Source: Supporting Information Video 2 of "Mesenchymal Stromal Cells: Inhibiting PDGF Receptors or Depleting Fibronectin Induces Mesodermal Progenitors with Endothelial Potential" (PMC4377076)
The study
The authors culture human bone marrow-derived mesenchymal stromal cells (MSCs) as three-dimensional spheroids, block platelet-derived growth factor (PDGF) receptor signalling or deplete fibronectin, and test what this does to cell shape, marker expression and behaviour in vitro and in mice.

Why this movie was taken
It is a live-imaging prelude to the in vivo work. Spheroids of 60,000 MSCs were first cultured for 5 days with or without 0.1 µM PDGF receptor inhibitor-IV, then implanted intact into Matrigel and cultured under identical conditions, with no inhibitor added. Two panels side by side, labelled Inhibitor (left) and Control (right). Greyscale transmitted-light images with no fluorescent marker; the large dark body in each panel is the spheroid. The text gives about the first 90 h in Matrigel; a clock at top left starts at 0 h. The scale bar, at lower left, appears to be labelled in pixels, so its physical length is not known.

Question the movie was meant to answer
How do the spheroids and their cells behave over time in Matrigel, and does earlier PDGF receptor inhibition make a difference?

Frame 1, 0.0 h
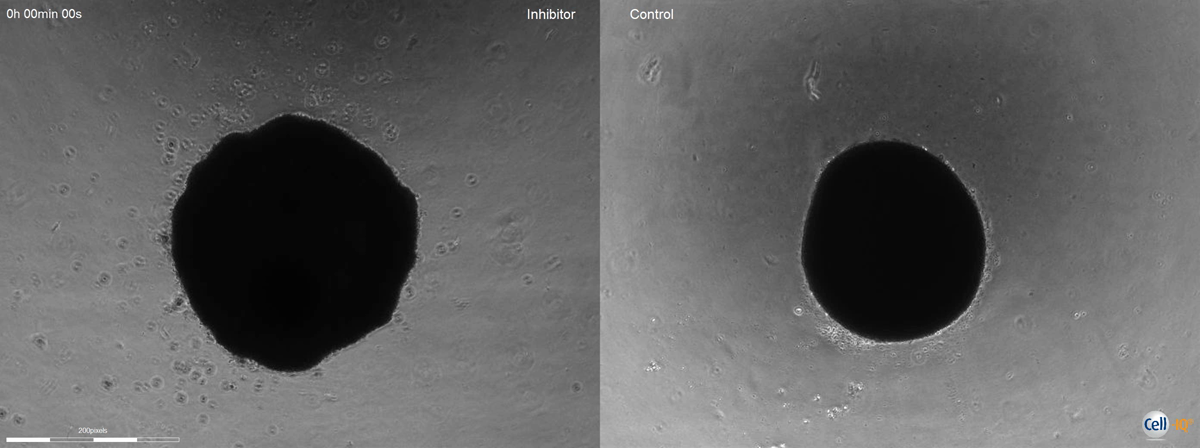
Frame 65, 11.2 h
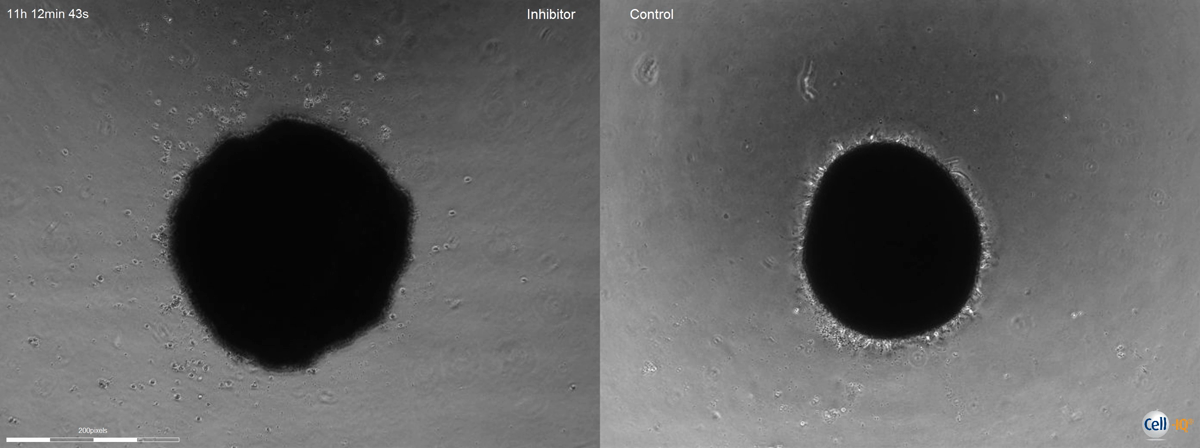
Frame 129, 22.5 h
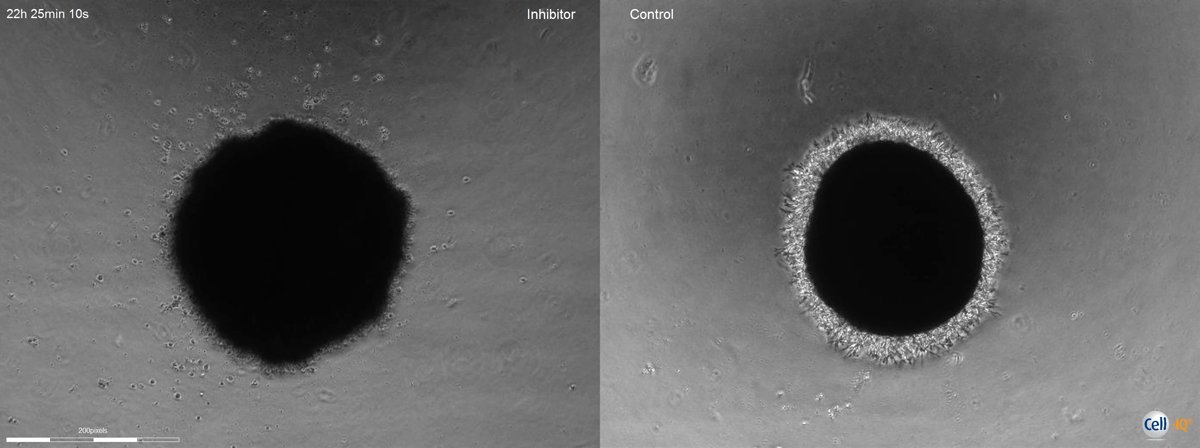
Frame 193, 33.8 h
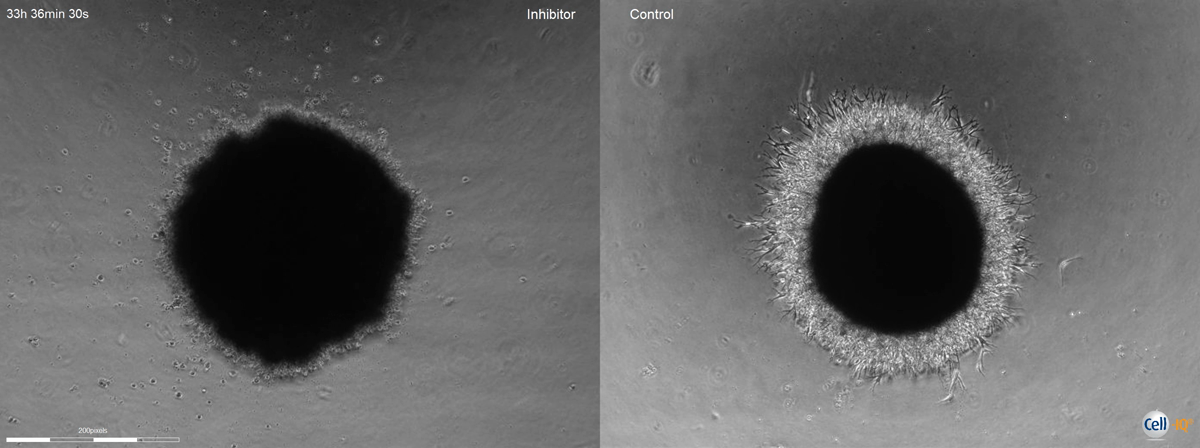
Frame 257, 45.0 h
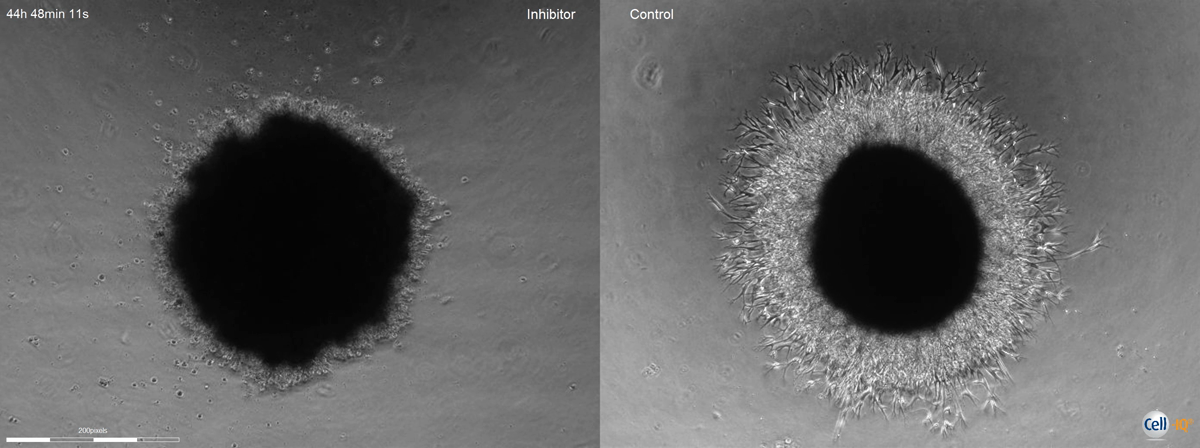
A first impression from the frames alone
Passive bodies in the gel seem to be drawn toward the control spheroid before cells reach them. Seen: both bodies hold nearly still for about the first 20 h. Between about 23 and 38 h they appear to shift toward the core, the right one both downward and inward, by roughly 5% of the core diameter by eye. The core's own edge shifts less. Inference: invading cells may be pulling the Matrigel inward ahead of them, so these bodies act as accidental traction markers. That would be direct evidence for the integrin traction the notes only assume. The notes treat loose bodies as stationary. The shift is small and was read from contact sheets.

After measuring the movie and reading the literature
Control spheroid draws surrounding gel inward before contact
Around one untreated ball of stem cells, debris in the gel was drawn toward the ball from every side before the crawling cells reached it, and around one drug-pretreated ball the same motion was several times weaker; the cause was not tested.

The cause of this motion is untested: the movie has no contractility or integrin block, no z-stack, and one spheroid per condition. What can be measured is the movement of the gel.

An untreated MSC spheroid sends a halo of spindle cells into Matrigel. The first reader thought two pieces of debris were drawn in before the cells arrived. Both of them were. After stage jitter was removed, each travels about 14 px toward the spheroid between 17.6 and 35 h, roughly 8% of the core diameter, while the core edge recedes about 2 px.

The motion is shared. Of 108 specks ahead of the control front, 91 move inward; within 130 px of the core edge it is 37 of 38, in all eight sectors. The 17 exceptions are all far out. The field converges on the spheroid within error and fits a radial pattern better than drift or zoom. A null comparison gave 0.00 px, and a synthetic pull was recovered.

Three results limit the reading. The debris was not still beforehand: one body drifted outward, the other sideways. The inhibitor spheroid also draws specks inward, 109 of 131, although weakly. And the idea that the pull spreads outward with time does not survive removing the selection of specks: the correlation falls from 0.62 to 0.12 in the longest-followed set.

At matched distance ahead of each cell front, the control shift is larger in 12 of 12 bins, by 2.3 to 13 fold, one of them not significant. Specks share a gel, so this compares two spheroids, not two populations; the spheroids also differ in size.

The likeliest explanation is that contractile outgrowing cells reel in the gel. Core radius is flat when the motion strengthens, so core shrinkage does not lead, although it may add later. The paper shows SMA in control outgrowths and less SMA after inhibition. Surface tension, sinking or gel digestion are not excluded. The first reader's 'direct evidence for integrin traction' goes too far.

The source paper shows the same experiment in Fig. 6C and 6E as stills, and I found no report of gel movement in the text or figures read. Video 1 has no gel. Inward displacement around spheroids is established in collagen and in basement membrane extract, where landmarks were tracked in the same way. What is left is a new cell type and a pretreatment difference seen once. It is a new case of a known kind.

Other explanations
1. Stage or gel drift, or zoom: rejected as the main cause; shifts converge from all 8 sectors and the radial fit wins. About 1%.
2. The bodies are live cells migrating inward: possible for any one, but 91 of 108 specks share one smooth field. About 3%.
3. Core compaction or surface tension pulls the gel: in control the core radius is flat at onset, then falls about 3 px, so a later share is possible. In the inhibitor panel the core shrinks 120.5 to 114.2 px by f121-151 but re-expands to 117.5 by f271 while specks keep moving inward, which counts against compaction as the whole explanation there. About 12% for control.
4. Spheroid sinking, gel drying, or digestion of Matrigel: cannot be excluded from one focal plane. About 9%. Uniform drying fits poorly because the shifts decay with distance.
5. Early outward drift: in both panels, so gel settling or swelling is likelier than cells pushing; not tested.

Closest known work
Nearest, PMC13768457 (opened): landmarks in basement membrane extract / invasion matrix move toward MDA-MB-231 spheroids at 2-3 µm/h, over 500 µm away, earlier where protrusions appear earlier. Same effect and read-out. Left as new: human bone-marrow MSCs, growth in Matrigel, and the comparison with a PDGFR-inhibitor-pretreated spheroid (n=1 each).
PMC7192581 (opened): tumour spheroids pull collagen; far-field shifts give the force; software includes a Matrigel look-up table.
PMC11078555 (opened): breast spheroids pull collagen toward themselves; separates tissue surface tension from mesenchymal traction, the distinction not resolved here.
PMC7854660 (opened): collagen contracts toward spheroids containing adipose stromal cells.
PMC11069407 (opened): collagen drawn to glioblastoma spheroids before migration by surface tension (rival 3).
PMC10585335 (opened): stromal cells modulate collagen displacement by tumour spheroids.
PMC10189430 (opened by keyword): ROCK or Rac1 inhibition blocks MSC spheroid migration; the passages returned show no matrix tracking.
Abstract only: PMC5566449 (PDGF-BB enhances collagen gel contraction); PMC4791242 (fibrosarcoma spheroid contracts collagen before invasion).

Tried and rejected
Fixed frame-1 templates lost most specks; replaced by registered, median-filtered stacks with stepwise tracking. First registration failed on an argument error. The single-step f101-141 match clips shifts over 4 px and is unused near the front. The first inhibitor front estimate was unreliable; a texture-based front was used for the matched comparison. Withdrawn after recheck: a front-outrunning reach (selection and censoring); 'five to ten times less' (actual range 2.3 to 13 fold, one bin not significant); compaction as the likely cause of the inhibitor signal (its core re-expands). Late inhibitor frames keep inward motion of about 0.5 px per 40 frames, but specks nearest the ring turned outward (+0.05, then +0.93 px; 32 each, f401-481), probably tracking cells, so no trend is drawn. No µm scale.

